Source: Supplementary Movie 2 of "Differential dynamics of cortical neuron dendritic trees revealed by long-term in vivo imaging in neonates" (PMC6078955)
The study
The authors image the barrel cortex of living newborn mice, where thalamocortical axons (TCAs) bring whisker-related input to layer 4, to study how layer 4 neurons shape their dendrites and what part the spatial pattern of input plays.

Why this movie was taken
It is the nerve-cut condition; Supplementary Movie 1 is the normal mouse. The pup is a TCA-GCaMP transgenic mouse at postnatal day 5 whose infraorbital nerve, which serves the whiskers, was cut at postnatal day 0. TCAs express the calcium sensor GCaMP6s (brighter when calcium rises). Two-photon imaging of layer 4 in the large-barrel field of the somatosensory cortex, unanaesthetised, to record spontaneous activity. One greyscale panel. The methods say a threshold of ΔF/F above 50% was used for the movie, so black probably means below threshold, not absence of tissue. Images were acquired at 1 Hz and the movie plays at 10-fold speed; no clock is printed, and many of the 620 frames are repeats, so real time per file frame is unsure. Scale bar 150 µm.

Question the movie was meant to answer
What, if any, spontaneous calcium activity do TCA endings show after the early nerve cut, and how is it arranged in space and time?

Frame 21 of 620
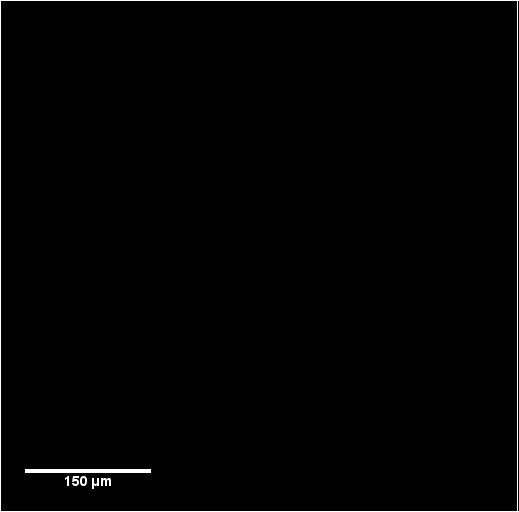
The tissue is layer 4 of a newborn mouse's barrel cortex, where axons from the somatosensory thalamus end on young layer 4 neurons. Whisker signals normally travel through the infraorbital nerve and trigeminal ganglion to the brainstem, then the thalamus, and finally these endings, which in intact pups gather into one cluster per whisker. Other work shows that thalamocortical endings in the first postnatal week also fire spontaneously, with those serving one barrel tending to fire together; such correlations could tell a layer 4 neuron which barrel its dendrites should favour.

Cutting the nerve at birth removes whisker input while the map is still forming, and is known to prevent normal barrel clustering. The thalamus and cortex remain connected, so the movie asks whether the endings still fire five days later, and whether they do so in patches, broadly together, or hardly at all. GCaMP6s sits in the axons, so a signal would report calcium entering them as they fire, not activity of layer 4 neurons.

At this moment the endings show no suprathreshold calcium rise anywhere across roughly 600 µm of cortex, enough for several large barrels. The axons are presumably present but quiet; weaker or sparse firing could lie below the 50% threshold. One silent frame cannot separate a pause between events from lasting loss of activity.

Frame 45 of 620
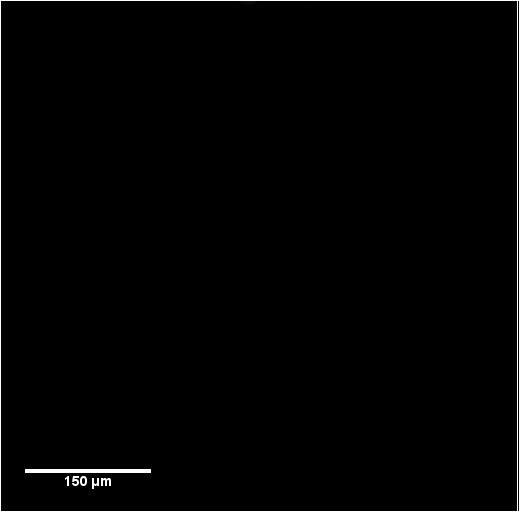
The thalamocortical endings have already fired once since the first dark view: a compact group about 130 by 170 µm rose weakly and was below threshold again one image later, with silent tissue all round it. The early nerve cut has therefore not abolished spontaneous firing in these axons. The group is no bigger than a single large barrel, but one weak event near the cutoff cannot tell a surviving barrel-like unit from the peak of a wider, mostly subthreshold rise.

Now the endings are again without a clear suprathreshold rise, apart from a barely detectable trace at one edge of the field, too faint and too cut off to count as firing. Because the earlier event was visible in only one image, a dark view says little about what the axons did a second or two before.

Long pauses are not in themselves evidence of damage, because spontaneous firing in the first postnatal week is known to be intermittent in intact pups too. What matters is whether later events fill barrel-sized patches or wider areas.

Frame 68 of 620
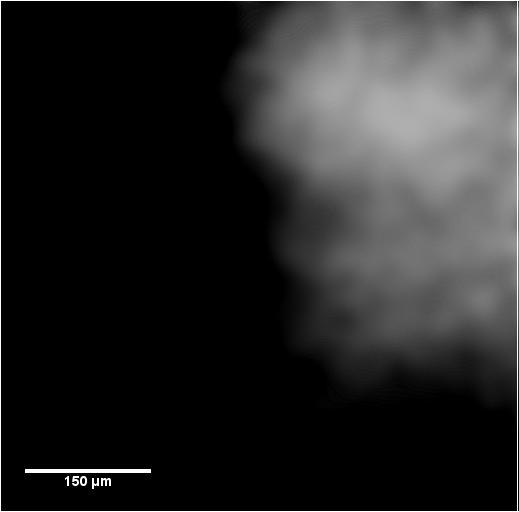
The thalamocortical endings fire repeatedly after the nerve cut, in bursts that move from place to place with silence between most of them. A large, strong group fired at the upper margin, where the edge trace had been, although the tissue was dark in between. Then a strong group of about 250 µm fired in one lower corner, and two weak ones in other corners. Next a band spanning the lower field, about 600 µm, fired strongly. In the following image most of it is below threshold and endings across about 345 by 475 µm above it are raised instead.

Only about a fifth of the tissue now active belonged to the band, so different endings took over with no dark image between; this could be spread, or two bursts in quick succession. The present group overlaps the first one with a different outline and exceeds a single barrel, which argues against fixed barrel-shaped units, though events are still few.

Whisker signals are cut off, so the drive must arise centrally to the cut. In other work, severing this nerve spares cortical patchwork activity while whisker-pad anaesthesia blocks it, pointing to the trigeminal ganglion (PMC11140076); brainstem or thalamus remain possible here. Shared firing over such a wide area would probably give a layer 4 neuron little cue for orienting its dendrites.

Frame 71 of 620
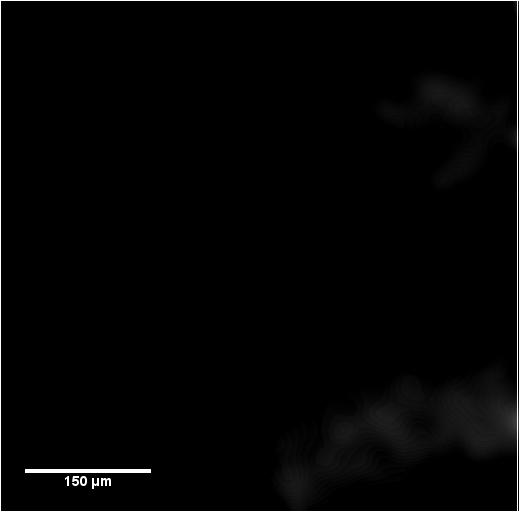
The broad burst is ending: most of the endings that were raised together have dropped below threshold, as calcium is cleared from the axons and GCaMP6s releases it. The last trace lies within the territory that had been most strongly active, as expected if the whole group stopped at about the same time and the strongest responders took longest to fall under the cutoff. That cutoff makes the ending look sharper than the real decline.

Meanwhile, endings just beyond the burst's lower border, almost all below threshold one image ago, are weakly raised in an oblique band about 280 µm long and under 100 µm wide. They are not newcomers: the whole strip lies inside the lower band that fired strongly just before the broad burst. Their calcium fell below threshold and has come back, so simple decay cannot explain it; they probably fired again, weakly, as their neighbours stopped. Activity passing back from the broad group, or a second pulse from the source that drove the band, would both fit, and these images cannot decide. The band's return in the same place also shows that some combinations of endings recur, even though their shape is unlike a compact barrel cluster.

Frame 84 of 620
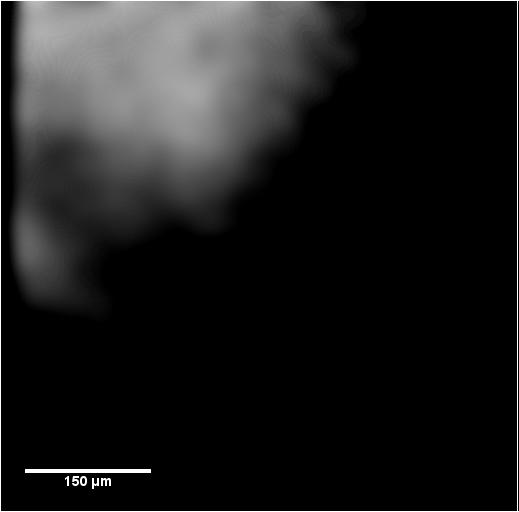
The thalamocortical endings have moved on to separate bursts on the side opposite the fading band. The band died out and the field fell silent before a new group fired there, so nothing visible carried activity across, although spread below threshold cannot be excluded. That group, about 300 µm wide and most of the field long, fired intensely, then dropped below threshold. After a weak patch roughly 75 by 130 µm at the same margin, endings across at least 400 by 370 µm are now raised together.

The two large groups overlap, but the endings that led the first are now mostly silent, while weak responders in the first are now strong. Shared endings therefore join different partners from burst to burst, supporting shifting boundaries. The weak patch overlapped a pocket that responded poorly in both large bursts, so that pocket contains endings able to fire. Probably overlapping sets of thalamic neurons, or their inputs, are being recruited in changing combinations. Layer 4 neurons here would receive intermittent input without a stable barrel-sized pattern.

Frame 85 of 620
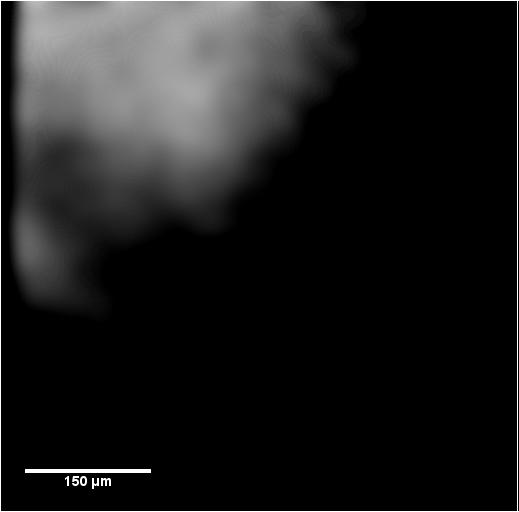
The thalamocortical endings show no change: the same large group is raised, with the same outline, the same strong and weak responders, and the same poorly responding pocket. So exact a match, in axons whose calcium should be rising or falling during a burst, probably means that this is a repeat of the same one-second image rather than a new moment in the tissue. It therefore does not show that the endings are holding a steady level of firing, and it says nothing yet about whether this burst is still growing, at its peak or already fading. The next distinct image is needed to tell whether the group falls below threshold together, as the earlier broad burst largely did, or recruits neighbouring endings.

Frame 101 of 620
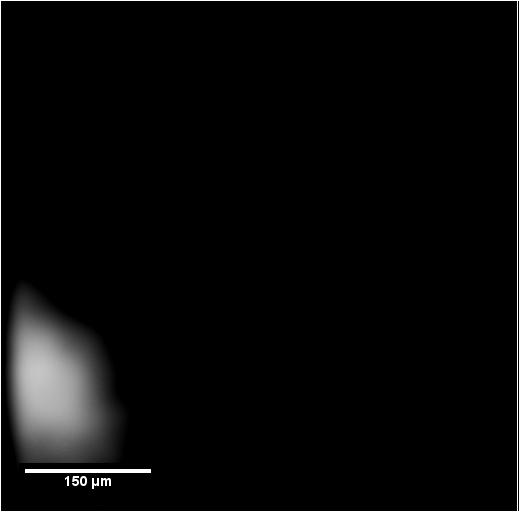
The thalamocortical endings of the broad burst fell below threshold across the whole group, strong and weak responders alike, and the field was silent before a different group fired. No neighbouring endings were seen to take over as the burst ended, unlike the earlier band, so it probably stopped because a shared drive upstream ended, with calcium then cleared from the axons.

The new burst is more intense and occupies about 140 by 215 µm at the same margin, mostly endings that were silent in the last burst; only a thin strip overlaps. These probably include endings that led the earlier intense burst on this side, now active without most of their former partners, which again favours changing combinations over fixed groups. Its visible size resembles one large barrel, but the group is cut off by two edges of the imaged area, so it may be larger and is not evidence of a surviving barrel unit. The silent gap argues against a visible wave carrying activity here.

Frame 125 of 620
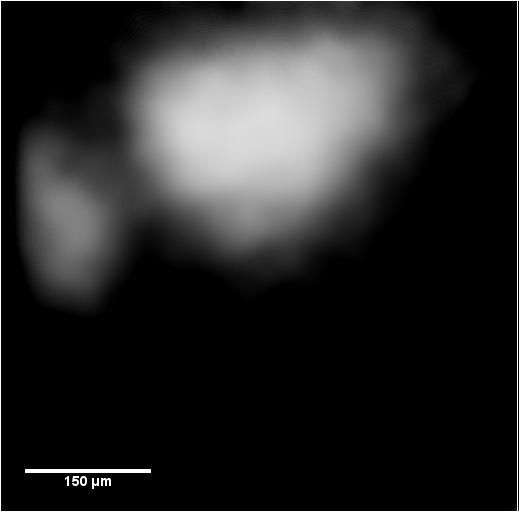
The thalamocortical endings went through a run of separate bursts here, ending in the brightest and one of the broadest of recent events. The margin group fell silent, then endings about 270 by 190 µm at the upper edge fired moderately. After a further pause a compact patch of about 130 by 185 µm inside that same upper territory fired again, weakly. In the next images firing jumped to the far lower corner and then to the side margin, about 190 by 305 µm, with no dark image between. These groups did not overlap, so a visible wave from one to the next is unlikely.

Endings across about 420 by 350 µm are now raised together, alongside a weaker group of roughly 125 by 235 µm at the side margin, joined to it by only a faint bridge. About half of this side group belonged to the margin burst just before, so it partly continues an event already under way. The main group, mostly dark one image earlier, takes in nearly all of the upper-edge territory but is strongest deeper in the field. A shared upstream drive is possible, but a new broad burst joining an ongoing margin burst fits the order better. The same upper and margin endings thus fire alone or within larger groups, which favours changing combinations over fixed barrel-sized units.

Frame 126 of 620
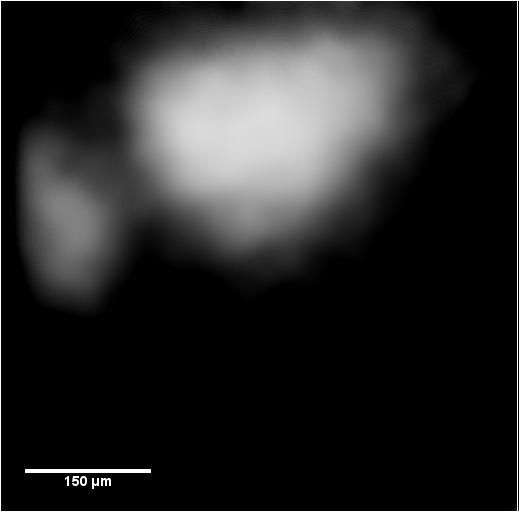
The thalamocortical endings show no change: the large group and the weaker side group keep the same outlines, the same relative strengths and the same faint bridge. As with the earlier matching pair, this is probably a repeat of one 1 Hz image, so it is not evidence of sustained firing.

It also leaves open whether the two groups share a drive. If they rise and fall together in the next distinct images, a common upstream source becomes more likely; if one fades well before the other, two bursts that happened to overlap would fit better.

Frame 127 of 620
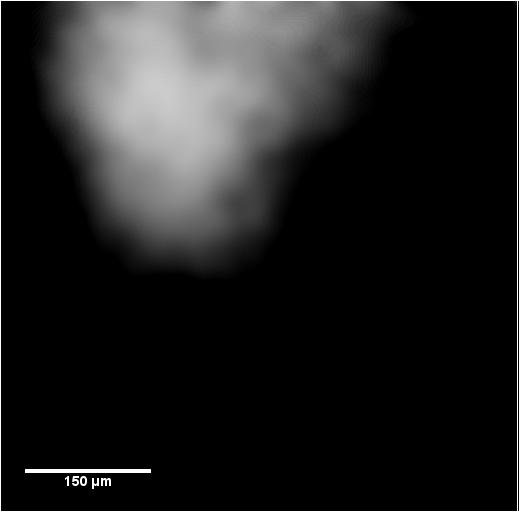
The thalamocortical endings have changed partners with no silent gap in between. The active area, about 430 by 330 µm, has shifted toward the upper edge and the near side margin. Endings in the dark gap above the side group and along the upper edge, silent or weak before, are now among the strongest. Decay cannot do this, so they must have been driven anew; more than half of the strongly raised tissue that was dark in the last image had fired in the margin burst just before it, so many of these endings are firing again after a brief drop. Meanwhile the side group has mostly dropped below threshold, and so have strong responders on the far flank of the main group, while the core between them stays raised.

This could be activity spreading sideways, or a second, overlapping burst starting as the first faded. One step, with uncertain timing, cannot decide, and tissue movement in an awake pup could contribute, though a simple shift does not fit the changed outline. The side group's loss leaves the shared-drive question open: it was weaker and would cross the cutoff sooner. The overlapping core joining different endings again argues against fixed barrel units.

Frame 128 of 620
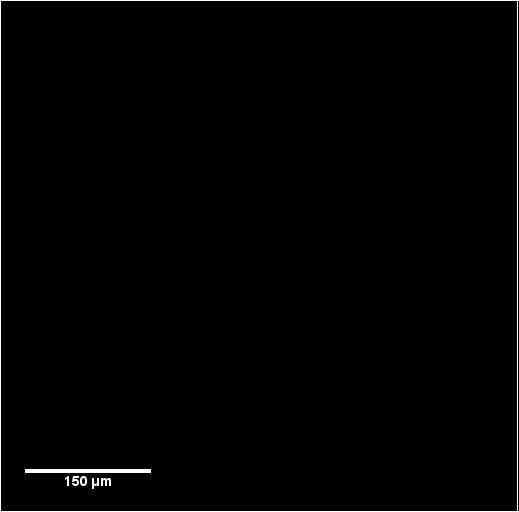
The thalamocortical endings have all dropped below threshold in one step, the recently recruited ones near the upper edge along with the core that had stayed raised. No neighbouring endings took over, so the sideways shift did not continue as a visible wave. That fits a second, overlapping burst, or a brief spread, ended by loss of a shared upstream drive, probably in the trigeminal ganglion, brainstem or thalamus.

Such an abrupt end is the usual one here: several earlier strong bursts, including those at the upper edge and side margin, also vanished between one sampled image and the next. GCaMP6s releases calcium slowly, so the strongest responders should outlast the weak ones, as they did in the earlier fading burst. Either the signal fell past the 50% cutoff between images a second or two apart, or the processing sharpens the fall; the true decay rate cannot be read here. Dark images therefore mark where calcium is below the cutoff, not complete silence, and they are weak evidence against spread.

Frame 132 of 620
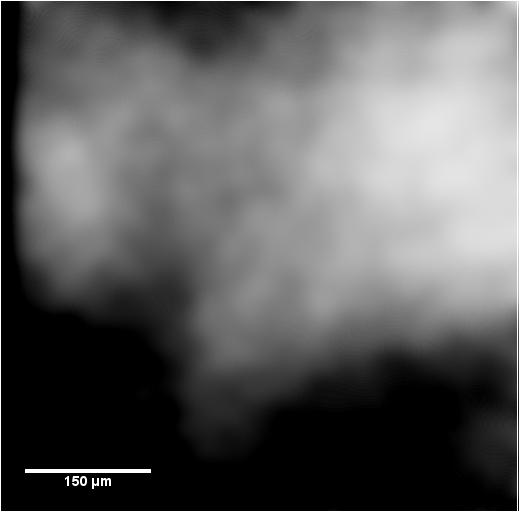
The thalamocortical endings have gone from two small, weak bursts to the widest one seen so far. First, endings at one side margin (about 105 by 185 µm) and a separate group in the far lower corner crossed threshold, with silent tissue between them. Then endings across nearly the whole width, about 590 µm, and at least 370 µm of depth rose together, while the corner group largely faded.

The side group stayed active as a local peak, so it was absorbed into the larger burst. It probably did not seed it: the strongest endings lie on the opposite flank, where nothing was visible just before, and calcium does not grade away from the side group. A shared upstream drive reaching many thalamic neurons between one sampled image and the next, probably a second or two, fits better, though a wave faster than the sampling, or tissue movement adding to the signal, remains possible. A layer 4 neuron here would receive input from every direction at once, with little barrel-specific contrast.

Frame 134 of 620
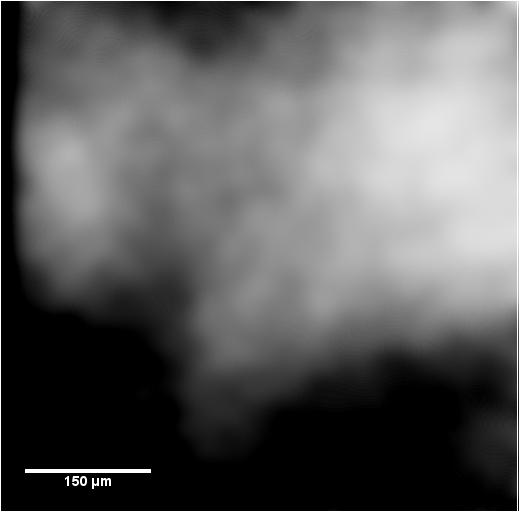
The thalamocortical endings show no change: the wide burst keeps the same outline, the same strongest responders on the far flank, the same local peak in the side group and the same faint remnant in the lower corner. As with the earlier matching pairs, this is probably a repeat of one 1 Hz image, so it does not show sustained firing across the field.

The match also leaves the burst's origin open. If the side group and the far flank decline in parallel in the next distinct images, a common source upstream of the cortex becomes more likely; if the active area moves across the field, a spreading wave would fit better.

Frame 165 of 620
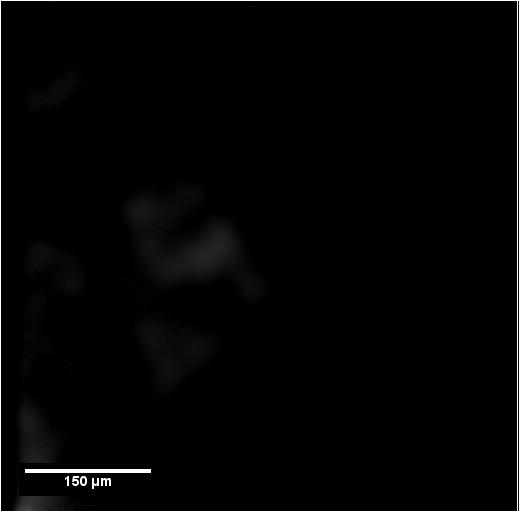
After the widest burst, the thalamocortical endings fell quiet in place and then produced only weak, local events. In the next image only a faint remnant about 240 by 205 µm survived, on the far flank that had been strongest; the side group was already below threshold, and no new tissue joined. A common loss of drive, with the strongest responders outlasting the rest, fits this better than a wave crossing the field, though the cutoff hides the weaker group's decline.

After a pause, a patch of about 65 by 80 µm rose at the side margin and, soon after, one of about 115 by 135 µm at the lower border. Both lay in tissue the wide burst had not visibly recruited, so its edge did not mark where endings can fire. The flank that led the burst gave no further signal in these samples, perhaps because those thalamic neurons or their inputs need to recover.

After a longer pause, a trace appeared at the lower border, and in the next image it is stronger and several faint islands are active with it, the largest about 130 by 100 µm and inside the wide burst's territory. They may be small separate groups, but more probably are the peaks of one broad, weak event barely crossing the cutoff. Their barrel-like size therefore does not show surviving barrel units.

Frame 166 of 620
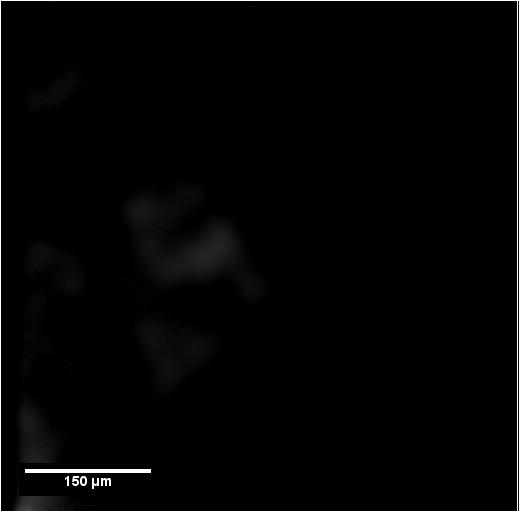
The thalamocortical endings show no change: the same faint islands are above threshold, with the same outlines and relative strengths. The central group is the largest, while the strongest signal is in a thin strip cut off at the lower border. As with the earlier matching pairs, this is probably a repeat of one 1 Hz image, so it does not show the endings holding a weak, steady level of firing.

It also cannot settle whether the islands are separate small groups or the peaks of one broad, weak event. If the endings between them cross threshold in the next distinct image and join the islands, a single broad event still building would be more likely. If the islands rise or fade independently, separate thalamic groups would fit better. A shared disappearance would say little, because all of them sit so close to the cutoff that a small fall in calcium would hide them together.

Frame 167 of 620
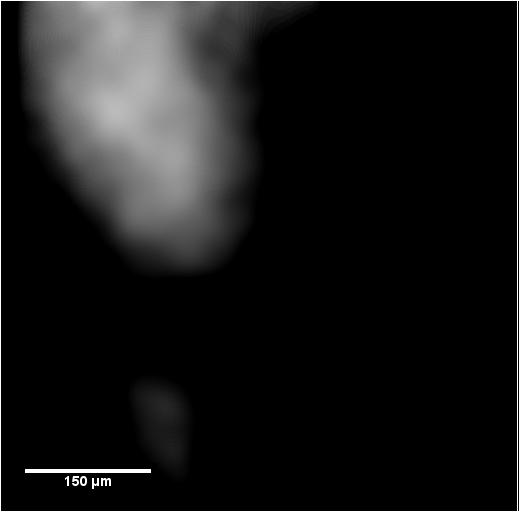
The thalamocortical endings have switched from a few faint islands to a strong burst centred elsewhere: endings across at least 285 by 325 µm, cut off by the upper edge and side margin, have risen together. The strongest responders lie in tissue that was below threshold one distinct image ago, so many thalamic axons were probably recruited by a new upstream drive.

The endings between the islands did not fill in. The main central island now lies only at the burst's weak lower fringe, and the other lower islands have mostly gone, which weakens my preferred reading of them as peaks of one broad event still building. They may have belonged to an event that was already fading. A faint island inside the new territory could have been the burst's start, but one step cannot show spread.

A weak group, about 70 by 125 µm, fires separately toward the lower border, barely overlapping an earlier island. Its partners and outline again look changeable, and the main burst exceeds a typical single barrel.

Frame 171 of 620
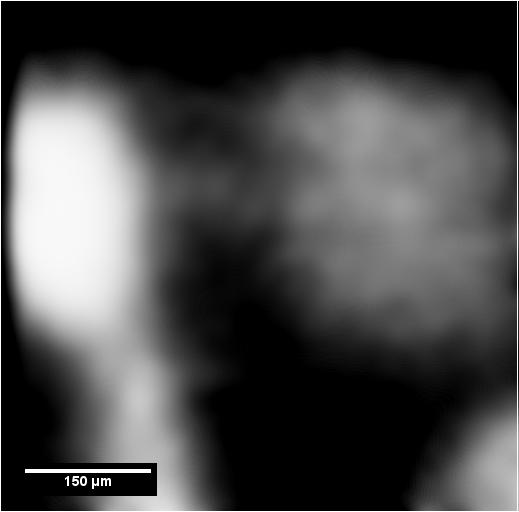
The thalamocortical endings dropped below threshold everywhere, then fired over most of the field in several groups of very different strength. Endings at the side margin, about 160 by 295 µm, give the most intense response yet, so strong that the display saturates and hides any peak within it. A strong band continues from them to the lower border, taking in the small patch that fired separately one burst ago, so those endings now have active neighbours joining them.

Across a weakly active gap, endings over about 290 by 360 µm are moderately raised, and a compact group fires in the far lower corner. Probably several thalamic populations were driven together with unequal strength, though coincident bursts are possible. The endings along the upper edge and inner flank, strong in the last burst, are now silent or weak, again showing changed partners. Tissue movement could exaggerate the margin's brightness and straight border. The dark step hides how this began, so spread cannot be judged.

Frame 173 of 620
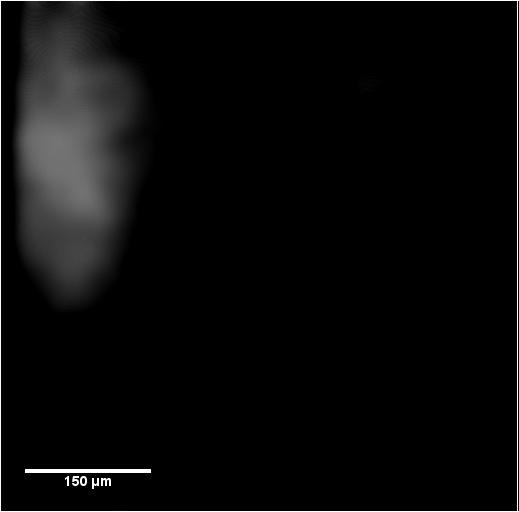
The thalamocortical endings are ending their strongest burst. The moderate far group, the band to the lower border and the lower-corner group have all dropped below threshold in one step, leaving only the side-margin endings clearly raised, at well under half their former brightness. The most intense responders outlasting the rest fits a shared loss of drive followed by calcium clearance, but the cutoff would also hide unequal decay rates, so a common source is not proven.

With saturation gone, the margin group shows uneven activity, with a central oblique peak. It spans about 165 by 370 µm and now reaches the upper edge, where roughly 65 µm of tissue had been below threshold. Decay cannot add signal there, so those endings were probably recruited late, by local spread or a separate drive. Tissue shifting upward could contribute, since the lower limit also moved up. One step cannot establish a wave.

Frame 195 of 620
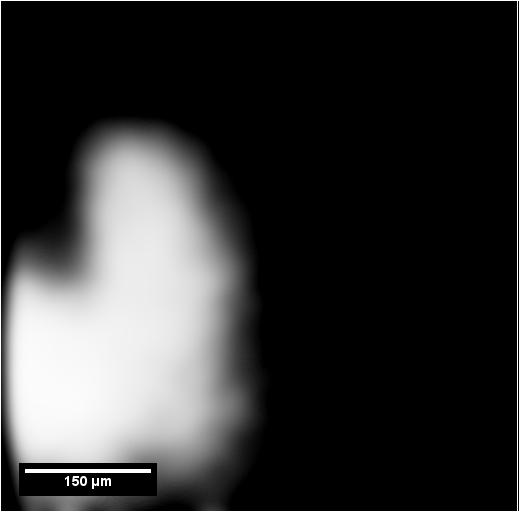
The thalamocortical endings that outlasted the last burst fell below threshold, and firing then moved down the same side margin. First a group of about 190 by 230 µm fired moderately low on that margin, in tissue that was dark as the last burst faded but had taken part in it earlier. After a pause of several dark images, a very strong burst recruited the whole of that group and many more endings around it, across about 310 by 465 µm cut off at the lower edge, so it is much larger than one barrel.

The most intense responders are the endings that had just fired in the smaller burst, so recent firing did not leave them unable to respond. Much of the upper margin is silent, leaving a notch beside an active lobe. Incomplete recovery is therefore a poor explanation for the notch; more probably the upstream drive reached another combination of neurons. The far half of the field stays below threshold, so intense firing need not engage the whole field. The burst appears at full extent after a dark image, so the gentle decline in signal away from the lower margin cannot distinguish spread from unequal drive.

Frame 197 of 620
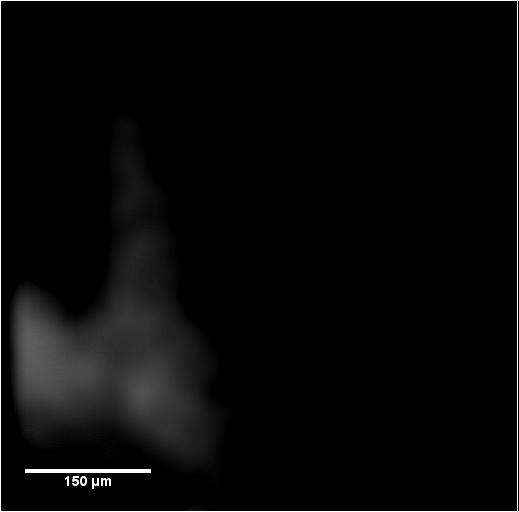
The thalamocortical endings of this burst are falling quiet in place: calcium drops to well under half its former level across the whole group in one step, and no tissue outside the old outline becomes active. Unlike the previous burst, this one shows no late recruitment as it fades, so loss of a shared upstream drive followed by calcium clearance fits better than activity moving on to neighbours.

The decline is uneven. The side-margin endings remain strongest, but a second peak about 140 µm deeper stands out, and the far lobe persists as a faint, narrow column. Endings along the lower side margin, among the most intense before, have nearly vanished while that weaker column survives, so the strongest responders do not always outlast the rest. Some axons probably stopped earlier, although near-saturation or tissue movement could contribute. The two peaks may mark separately driven subgroups, but one fading image does not make them barrel units.

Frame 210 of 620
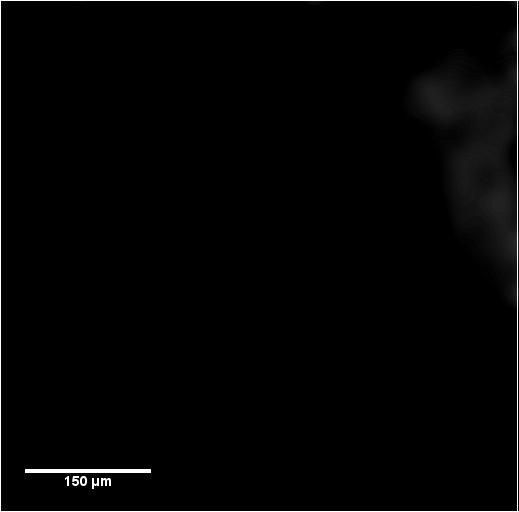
The thalamocortical endings of the last burst dropped below threshold together, peaks and faint column alike, so those two peaks left no trace of separate timing. After several dark images a different group fired strongly at the opposite side margin, across about 200 by 445 µm. What remains now is its fading remnant, about 120 by 290 µm, at roughly an eighth of its former level there. The remnant lies wholly inside the burst's outline and mostly where it was strongest, so this group too is ending in place, without recruiting neighbours.

This far tissue stayed below threshold throughout the last strong burst, but all of it had taken part in the widest burst earlier. Its silence was therefore not an inability to fire; its thalamic neurons were probably just not driven enough that time. No visible activity crossed the field between the two bursts, which favours a separate upstream drive, although the cutoff could hide a weak spread. The group is cut off by the field edge, so it may be part of a larger burst outside, and the remnant's patchiness near threshold is not evidence of barrel units.

